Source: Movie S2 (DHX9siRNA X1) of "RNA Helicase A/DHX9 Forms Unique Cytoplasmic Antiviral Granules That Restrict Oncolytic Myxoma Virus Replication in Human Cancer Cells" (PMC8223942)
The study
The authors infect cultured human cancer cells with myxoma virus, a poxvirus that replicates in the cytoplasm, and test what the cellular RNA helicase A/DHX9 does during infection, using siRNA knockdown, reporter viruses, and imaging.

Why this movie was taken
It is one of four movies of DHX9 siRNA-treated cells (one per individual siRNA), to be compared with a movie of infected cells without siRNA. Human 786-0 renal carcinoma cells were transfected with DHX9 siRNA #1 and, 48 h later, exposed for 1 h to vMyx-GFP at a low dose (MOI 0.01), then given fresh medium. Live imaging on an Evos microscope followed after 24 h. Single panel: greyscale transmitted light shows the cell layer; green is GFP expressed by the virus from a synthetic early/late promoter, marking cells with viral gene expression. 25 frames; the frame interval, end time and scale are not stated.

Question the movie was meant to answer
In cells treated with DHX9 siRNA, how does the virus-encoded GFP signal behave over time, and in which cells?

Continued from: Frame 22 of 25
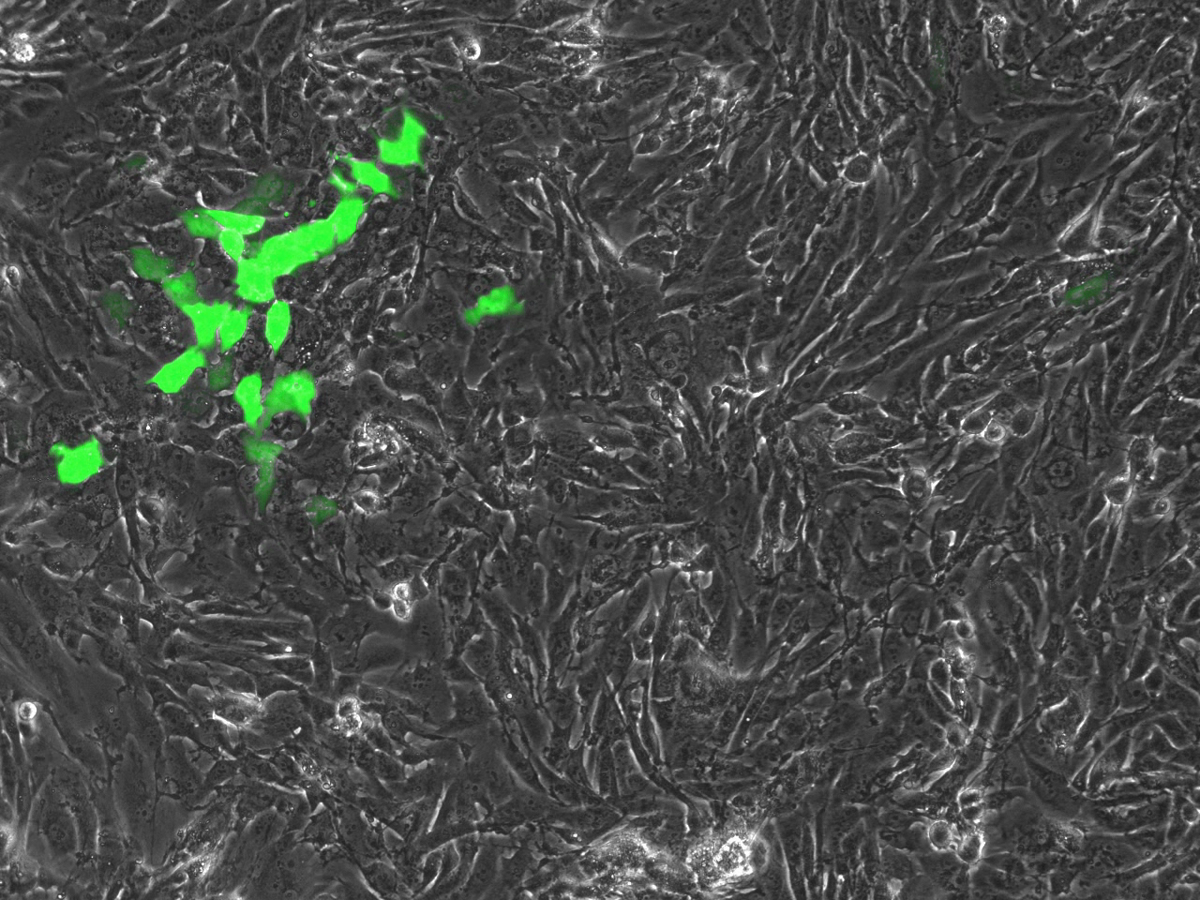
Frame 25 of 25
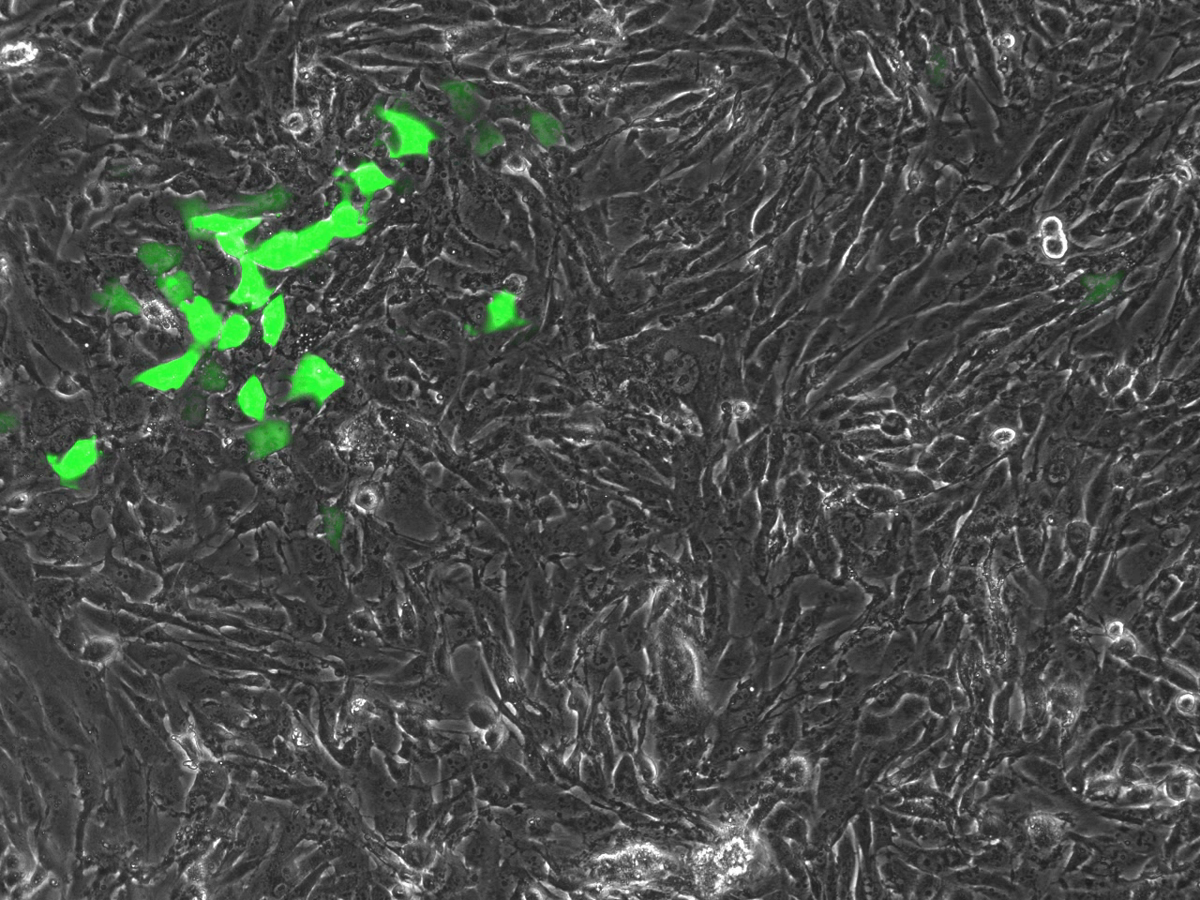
Infection appears to be starting a third round at the outer edge of the focus. Beyond the outer cell of the upper pair, two previously dark cells become faintly but clearly GFP-positive almost together, and a third between them follows a frame later; all three reach about a third of core brightness at their peaks by the last frame. The nearest lies one to two cell widths from a cell that switched on about twelve frames earlier and has since filled with GFP, but the furthest is about three widths away. Serial local spread now explains the pattern better than delayed inoculum, perhaps by virus released a short way into the medium as well as by contact, though this is not proof of new virions. A weak cell also emerges near the isolated bright cell.

Behind this front, the outermost cell on the opposite flank gains GFP about threefold, but its inner neighbour's rise has not continued. The enclosed cell is still dim. Core cells contract or stretch without visible lysis. One GFP-negative, granular cell hemmed in by this flank abruptly contracts into a refractile body in the last frame, possibly dying, while a GFP-negative cell far away rounds and divides.

By the end, expression has deepened and spread modestly, but most cells remain GFP-negative. Any DHX9 effect must be judged against the movie without siRNA.

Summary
Myxoma virus replicates in the cytoplasm, and its early/late promoter makes GFP a report of viral gene expression, not of virion release. Imaging began about 24 h after infection; the frame interval is unknown, so times are frame numbers. At frame 1, about six strongly positive 786-0 cells and several dim neighbours formed one small focus. By frame 7 several of those neighbours had filled with GFP, probably as replicated genomes fed late transcription. Around frame 10 few new cells joined. By frame 13 a second set had switched on around the focus, and its members brightened at different rates through frames 16-22. By frame 25 three faint cells had appeared beyond the outer upper cell, suggesting a third round. This stepwise, mostly local pattern fits progeny passing to nearby cells, although late-starting infections from the inoculum could contribute. Bright cells changed shape but stayed attached without visible lysis. Most cells remained GFP-negative, and some of them divided.

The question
In these DHX9 siRNA-treated cells, viral GFP intensified and spread from one focus. Strong cells rose from about six at frame 1 to roughly fifteen at frame 25, with about fifteen weaker or trace cells, most at the rim, and the GFP-positive area grew about 2.7-fold. Frames 1 and 7 show deepening expression, frames 13 and 19 the second set of infections, and frame 25 the new outer cells. Distant positive cells stayed faint and started no second focus. The companion movie without siRNA begins with one strong cell and ends with about five, again in a local cluster; its GFP area is about eight times smaller at the start but grows about sixfold. The larger infection here was therefore largely present before imaging, and faster growth during the movie is not shown. These are single fields with unstated intervals and different starting sizes, GFP does not measure new virions, bright cells saturate, and knockdown is not visible, so the comparison cannot by itself show what DHX9 does.

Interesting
1. Some cells support infection slowly or poorly. One enclosed by bright neighbours crept up to only about 30% of core brightness over more than 20 frames. One remote cell rose mainly at frames 11-13 and then stayed at about a quarter of core brightness or less; another never exceeded a trace. Interferon signalling, cell state or uneven knockdown could restrict them. I am fairly sure of the difference but not its cause. Staining single cells for DHX9, viral replication factories and interferon-induced proteins, or blocking JAK signalling, would test this.

2. The focus grew unevenly, reaching furthest beyond its upper flank, with about 10-12 frames between rounds. Cell contacts, migration or locally permissive cells could guide spread. Confidence is low with one focus. Tracking many foci under a viscous overlay or neutralising antibody, and with a late-only reporter, would separate contact spread from free virus and time each round.

3. Strongly infected cells kept moving and extending processes without visible lysis, so apparent spread may not require cell death. In vaccinia, a related poxvirus, enveloped virions leave living cells whereas mature virions spread after lysis [PMC10269806]. I am moderately confident, as subtle membrane damage would be missed. A membrane-impermeant death dye and tagged virions would test it.

